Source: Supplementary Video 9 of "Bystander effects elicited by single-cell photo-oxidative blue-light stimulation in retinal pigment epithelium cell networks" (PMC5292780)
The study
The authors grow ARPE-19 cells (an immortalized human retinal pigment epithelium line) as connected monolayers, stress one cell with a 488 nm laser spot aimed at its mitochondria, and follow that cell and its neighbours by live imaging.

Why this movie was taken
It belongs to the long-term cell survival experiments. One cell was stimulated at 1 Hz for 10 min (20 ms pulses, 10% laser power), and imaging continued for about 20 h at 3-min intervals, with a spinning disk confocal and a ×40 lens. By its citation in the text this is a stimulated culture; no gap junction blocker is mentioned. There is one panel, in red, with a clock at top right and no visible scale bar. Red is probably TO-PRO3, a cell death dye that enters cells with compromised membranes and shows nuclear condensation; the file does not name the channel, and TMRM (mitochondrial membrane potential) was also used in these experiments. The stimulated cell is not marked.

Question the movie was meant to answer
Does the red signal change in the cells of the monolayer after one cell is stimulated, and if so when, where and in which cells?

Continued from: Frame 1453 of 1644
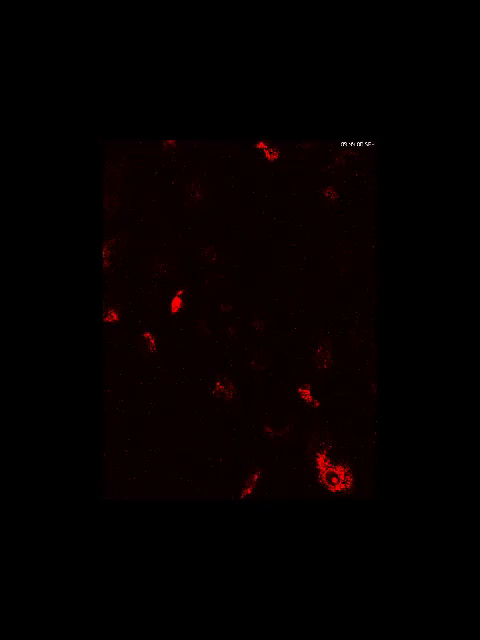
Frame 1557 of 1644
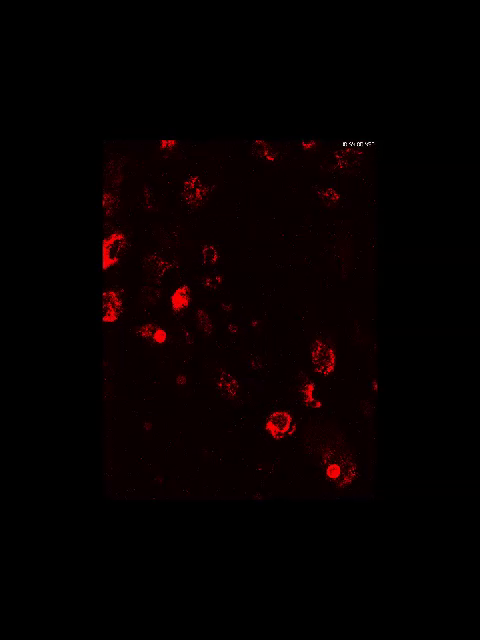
Two cells on opposite flanks of the central site are probably dying, the strongest sign yet of dye entering nuclei. In the lower corner cell, the central spot enlarges by about 10:42, and by about 10:46 a compact, uniformly bright round body sits inside the former dark nucleus. At the same moment its granular network breaks up and a faint haze fills the rest of the cell. The other cell has gathered thick granules beside a dark gap; that gap fills at about 10:52 and condenses to a similar body by 10:54. Nuclear filling with haze in the cytoplasm fits dye escaping from failing mitochondria, or TO-PRO3 entering after membrane failure; a rounded cell fragment is less likely. The corner cell's spot, which I called a nucleolus or overlying mitochondria, may have been early dye entry.

The elongated cell at the lower edge curves by 10:08 and vanishes by 10:18 without returning, suggesting detachment or exit.

After 10:30, many faint networks and the central bodies sharpen together, probably through refocusing or a gain change, so some losses I attributed to depolarization were overstated. The lower ringed cell forms a bright ring again, and a strong oval network fills the site where the large ring-shaped cell had faded. Several intact-looking cells lie between the two nuclei, which does not support contiguous spread.

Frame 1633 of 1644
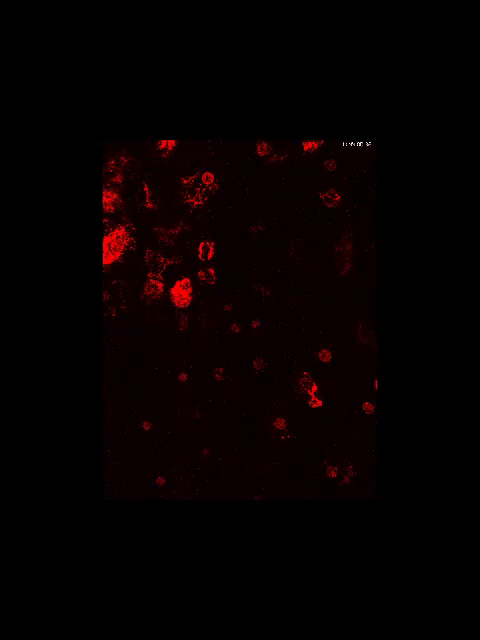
Cells now die in quick succession across the layer, most in a similar sequence. The oval cell at the large ring-shaped cell's site swaps its granular network for one compact, bright round body between about 11:14 and 11:17 on the restarted clock, so if it is the same cell, its fading hours earlier was not final. The lower ringed cell follows by about 11:26, a cell at the outer flank shows one by 11:32, and an upper granular cell by about 11:44. The signal fits chromatin condensing as mitochondria depolarize and membranes fail. A fainter cell in the lower layer instead loses its granules by about 11:20, leaving a small dim body with no bright stage.

The first bodies fade sharply within about 10 to 20 min, leaving small dim remnants, and later ones shrink slightly as they dim. TO-PRO3 bound to DNA would usually persist, so brief binding of TMRM released from mitochondria is plausible; in cultured neurons released TMRM readily permeates the nucleus (PMC3587568). Bleaching or DNA breakdown could do the same. The long-lived central bodies resemble these remnants, so they are probably old dead nuclei rather than cell fragments.

Some upper-layer cells brighten together, probably partly through focus or tilt. A branched cell among the dying ones keeps its network, so the deaths are loosely clustered but not a contiguous front. Delayed laser stress or cumulative imaging damage could contribute.

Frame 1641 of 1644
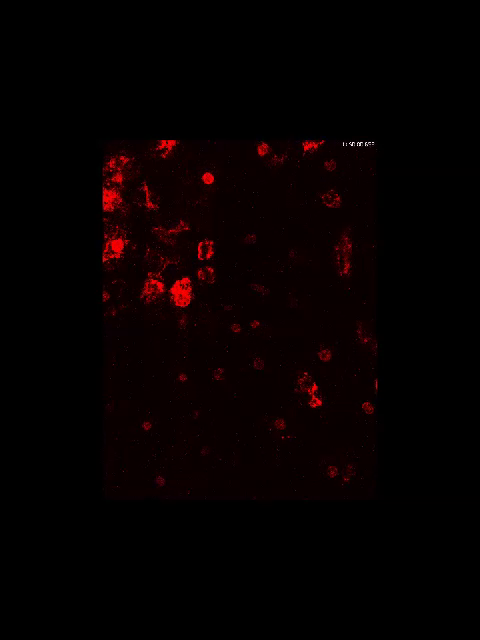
Two more cells now go through the death-like sequence, quickly enough to follow. From about 11:45 to 11:50 on the restarted clock, the upper granular cell loses almost its whole mitochondrial network while its nucleus goes from a bright rim to a uniformly bright disc. In the very bright cell at the outer flank, the nucleus is only slightly distinct until about 11:48, then stands out as a compact body by 11:50 as the surrounding granules thin.

Because granules vanish as the nucleus fills, one dye may be moving from depolarizing mitochondria to nucleic acids. TMRM could do this briefly; TO-PRO3, also cationic, might too if some had accumulated in mitochondria. Fresh TO-PRO3 entry through a leaky membrane remains possible.

The dense cell and two small ringed cells nearby keep their networks, and an elongated cell on the opposite flank brightens, possibly through focus. Death therefore remains late and cell by cell, without a visible front from the centre, so its link to the laser stays unproven.

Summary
ARPE-19 cells keep polarized mitochondria around their nuclei, and gap junctions can pass signals between neighbours, so stress in one cell may be spread or buffered. For the first 6:24 on the clock, small bodies appear at one central site while granular mitochondrial signal fades around it, largely through focus drift, since dense networks return when the plane is reset at 6:24. The clock then restarts, probably after only minutes. From 0:01 to about 5:38 the layer looks alive: dense networks surround dark nuclei, and three central bodies, probably old dead nuclei, persist. Cells then fail one by one. A lower-layer cell collapses at 5:51 to 6:15, the large ring-shaped cell loses most of its network by 7:26, and the cell just below the centre contracts abruptly at 7:57 and is gone by 8:25, leaving a small round body. Many others dim by 8:35, partly through focus changes, and brighten again after 10:30. From about 10:42 to 11:50, cells swap granular networks for compact, bright nuclei, which probably means mitochondrial depolarization, chromatin condensation and death. By the end, small compact bodies dot most of the lower layer, while several cells in the upper layer and near the centre keep their networks.

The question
The movie answers this partly. The signal does change: granular cytoplasmic signal is lost in many cells, mostly after 5:38 on the restarted clock (frames 1141 to 1453), then compact nuclear signal appears (frames 1557 to 1641). Early new bodies are confined to the central site (frames 61 to 241). Late losses are heaviest in the lower layer and outer flank, and do not move outward from the centre: two small ringed cells near the central bodies still have networks in frame 1641. The stimulated cell is unmarked, the dye is unnamed, focus and exposure change, and this movie shows no unstimulated layer. It therefore cannot show that the laser, rather than long imaging, caused the late deaths. Illuminated TMRM can itself generate reactive oxygen species (PMC9146742).

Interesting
Nuclear signal rises as the mitochondrial network vanishes, within about 5 min in the upper granular cell (11:44 to 11:48), and the first such nuclei dim within 10 to 20 min. In the lower corner cell a haze fills the cytoplasm as the nucleus lights up (about 10:46). One dye may move from depolarized mitochondria to nucleic acids. The sequence is clear, the mechanism a guess. Separate TMRM and TO-PRO3 channels, with FCCP as a depolarizing control, would test it.

Mitochondrial signal loss may be reversible. The large ring-shaped cell falls to about a quarter of its signal by 7:26, yet granules reappear at its site from about 8:58, a strong network stands there by about 10:45, and its nucleus condenses only at 11:14 to 11:17. I am moderately unsure, because a neighbour could have moved in and focus changed. Nuclear labelling with single-cell tracking, focus lock and a caspase reporter would help.

Some cells survive near dying ones, including the small ringed pair. They might be better coupled, have stronger antioxidant defences, or simply fail later. The survival is clear up to 11:50, the cause unknown. Dye-coupling maps, a gap junction blocker, ROS sensors and unstimulated, equally imaged controls would separate these.

